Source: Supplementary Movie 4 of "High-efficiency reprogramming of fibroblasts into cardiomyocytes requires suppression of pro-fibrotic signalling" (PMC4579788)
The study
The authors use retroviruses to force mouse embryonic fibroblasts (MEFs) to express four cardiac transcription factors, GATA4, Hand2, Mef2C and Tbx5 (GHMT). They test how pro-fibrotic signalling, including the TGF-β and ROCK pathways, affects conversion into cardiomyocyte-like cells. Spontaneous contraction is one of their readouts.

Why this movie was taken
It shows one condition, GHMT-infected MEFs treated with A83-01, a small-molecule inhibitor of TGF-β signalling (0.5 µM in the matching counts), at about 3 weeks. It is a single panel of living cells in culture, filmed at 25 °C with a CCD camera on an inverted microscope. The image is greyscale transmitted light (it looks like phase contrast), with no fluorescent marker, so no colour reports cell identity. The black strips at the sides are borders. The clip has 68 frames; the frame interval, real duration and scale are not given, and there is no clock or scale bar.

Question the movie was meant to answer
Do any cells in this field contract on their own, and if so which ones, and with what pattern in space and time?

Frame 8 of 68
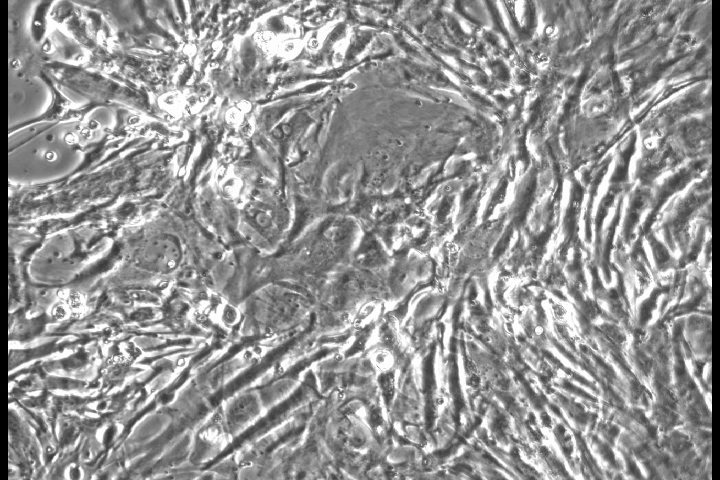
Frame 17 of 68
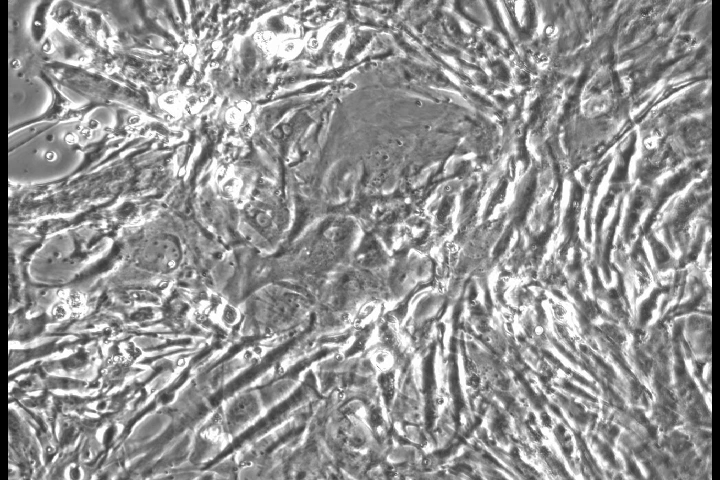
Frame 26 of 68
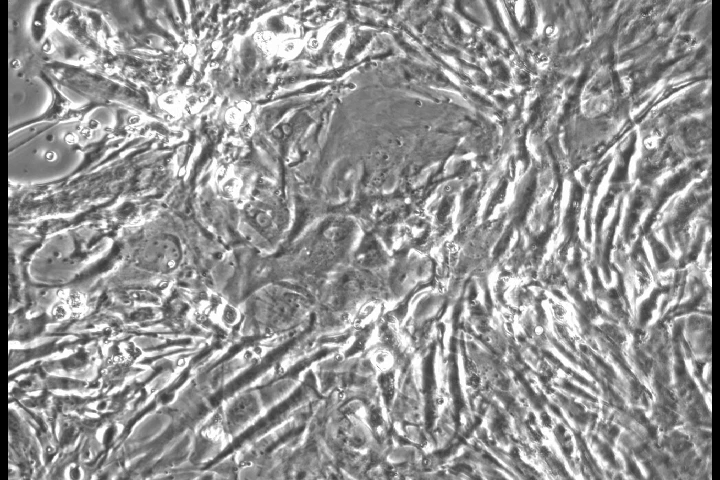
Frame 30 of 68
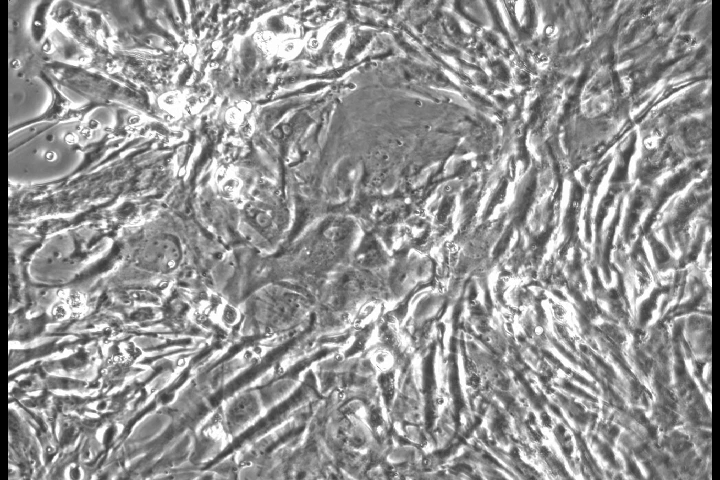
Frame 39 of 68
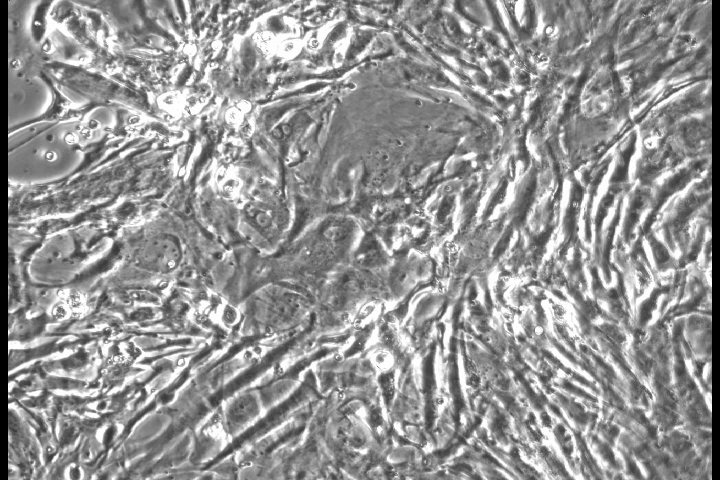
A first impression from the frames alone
A beat that travels along one strip, with an origin and direction that change from beat to beat. Seen (full-rate notes; the displacement is too small to measure on the contact sheets): shortening starts near frames 3, 11, 23, 37, 48, 58 and 67. In full beats it takes several frames to cross the strip, and the middle is already lengthening while an end shortens. Most beats start in the middle, but those at 37 and 67 start nearer the flat cells. Established: an action potential normally excites a single cardiomyocyte almost at once, whereas calcium waves passed between release sites are slow and can start at different places. Inference: this may be wave-driven contraction in an immature reprogrammed cell. Slow handover between tightly joined cells would look the same. The background expects beating, not this internal pattern.

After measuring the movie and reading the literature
One heart-like strip contracts in slow travelling waves
In one strip of fibroblasts being turned into heart muscle, shortening creeps along the strip over several frames, clearly so in 5 of 7 beats, from starting points that change and sometimes over only part of it; what drives it (calcium waves or slow handover between joined cells) is untested.

Not tested, first: nothing in this film reports calcium, voltage or cell borders, and it has no clock or scale. The cause of what follows is inference.

Heart muscle cells normally shorten almost everywhere at once. One granular strip in this reprogramming culture does not. Measured along its length, shortening moves as a band in 5 of 7 beats; one beat is too untidy to call (p=0.10) and the last is cut off. Five beats begin in the middle and two at the flat-cell end. Beats 3 and 23 spread both ways, 36 runs from the flat cells towards the knot, 48 reaches only the flat-cell side and 57 only the knot side. Fronts move at 12-15 px per frame towards the flat cells; some fits towards the knot are unstable. So the first reader's observation holds, with a correction: two of six beats filmed to the end are partial.

It is not a video artefact. Noise resets at frames 25 and 49, but motion precedes them, and a neighbouring cell shortens within one frame in 3 of 3 fitted beats.

Clear internal travel was found in one body each in 3 of 5 other movies: Movie 3 (3 of 3 events), Movie 8 (7 of 7) and Movie 1 (2 of 3). Movie 1 had no A83-01, so the inhibitor is not required for travel. These bodies were chosen because they moved. Movie 6 is ambiguous. Changing origins were seen only in the Movie 4 strip.

A calcium-release wave in an immature cell is my best guess, at about 55%. Handover between a few joined cells remains at about 30%: the strip looks heterogeneous, and both partial beats stop in the same region. The Movie 8 cell, single by its caption, favours an internal wave. The paper's calcium film goes the other way: in one long body, calcium rises within about one frame in 5 of 5 measured beats, where a typical wave should have taken two or three. That body may be several cells, and the culture differs. The reader's inference is therefore possible but undecided.

The paper counts beating cells and gives calcium and voltage against time only. The nearest work I opened shows one- and two-way calcium waves with contraction in injured adult rat myocytes. What is left as new is a travelling contraction with moving origin in one directly reprogrammed strip, a new case of a known kind. Fast calcium and voltage imaging with a membrane dye, and ryanodine receptor block, would decide it.

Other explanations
1. Slow electrical or mechanical handover between two or three joined cells: about 30%. For: heterogeneous strip, connexin-43 contacts in sister cultures, and beats 48 and 57 both stop at s~85-115, as at a border. Against: graded front on the flat-cell side; travel in the Movie 8 cell. Not excluded.

2. Mechanical or sarcomere-level relay without a calcium wave: about 7%. Against: quiet gaps and discrete, sometimes partial, beats. Related waves are known on myofibrils (abstract only).

3. One action potential crossing a single cell: about 3%. Against: 4-7 frame crossings and partial beats; the frame interval is unknown.

4. Video artefact, drift or passive tugging: about 3%. Against: both directions, still patches, beats away from keyframes, a synchronous neighbour.

About 2% is left for causes not listed.

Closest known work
Nearest opened: PMC9842683 (passages). Calcium waves within single heart muscle cells, one-way or two-way, 117.8 ± 23.2 µm/s, with asynchronous contraction and no spread to neighbours. Same: slow internal fronts with contraction. Different: injured adult rat myocytes, calcium measured, fixed patterns. Left as new: contraction fronts, with changing origin in one strip, in directly reprogrammed mouse cells; motion only.

PMC3567046 (passages): hiPSC cardiomyocytes, delayed central calcium rise without T-tubules; sparks did not become waves. This is against assuming waves in immature cells.

PMC3935923 (keyword passages): closest system, MEF reprogramming with TGF-β inhibition; synchronous group beating filmed, no wave passage returned.

Abstracts only: PMC6597731; PMC6042741, PMC3069979, PMC2671137.

Eight searches of open papers by title and abstract found no report in directly reprogrammed cells; this is not proof of absence.

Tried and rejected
Whole-field flow gave no output, repeated on a crop. Keyframes as the cause of beats 23 and 48: rejected. Lower strip near y 155-200: too noisy to use. Movie 6 as proof of two modes in one group: dropped, fits overlap. First report called Movie 7 too slow to test: corrected, in its long body it argues against slow whole-length waves. Claim about 'many' reprogrammed cells: dropped. Slow bright blobs elsewhere in the field: unexplained. Conversion of the beating films to µm/s not attempted.

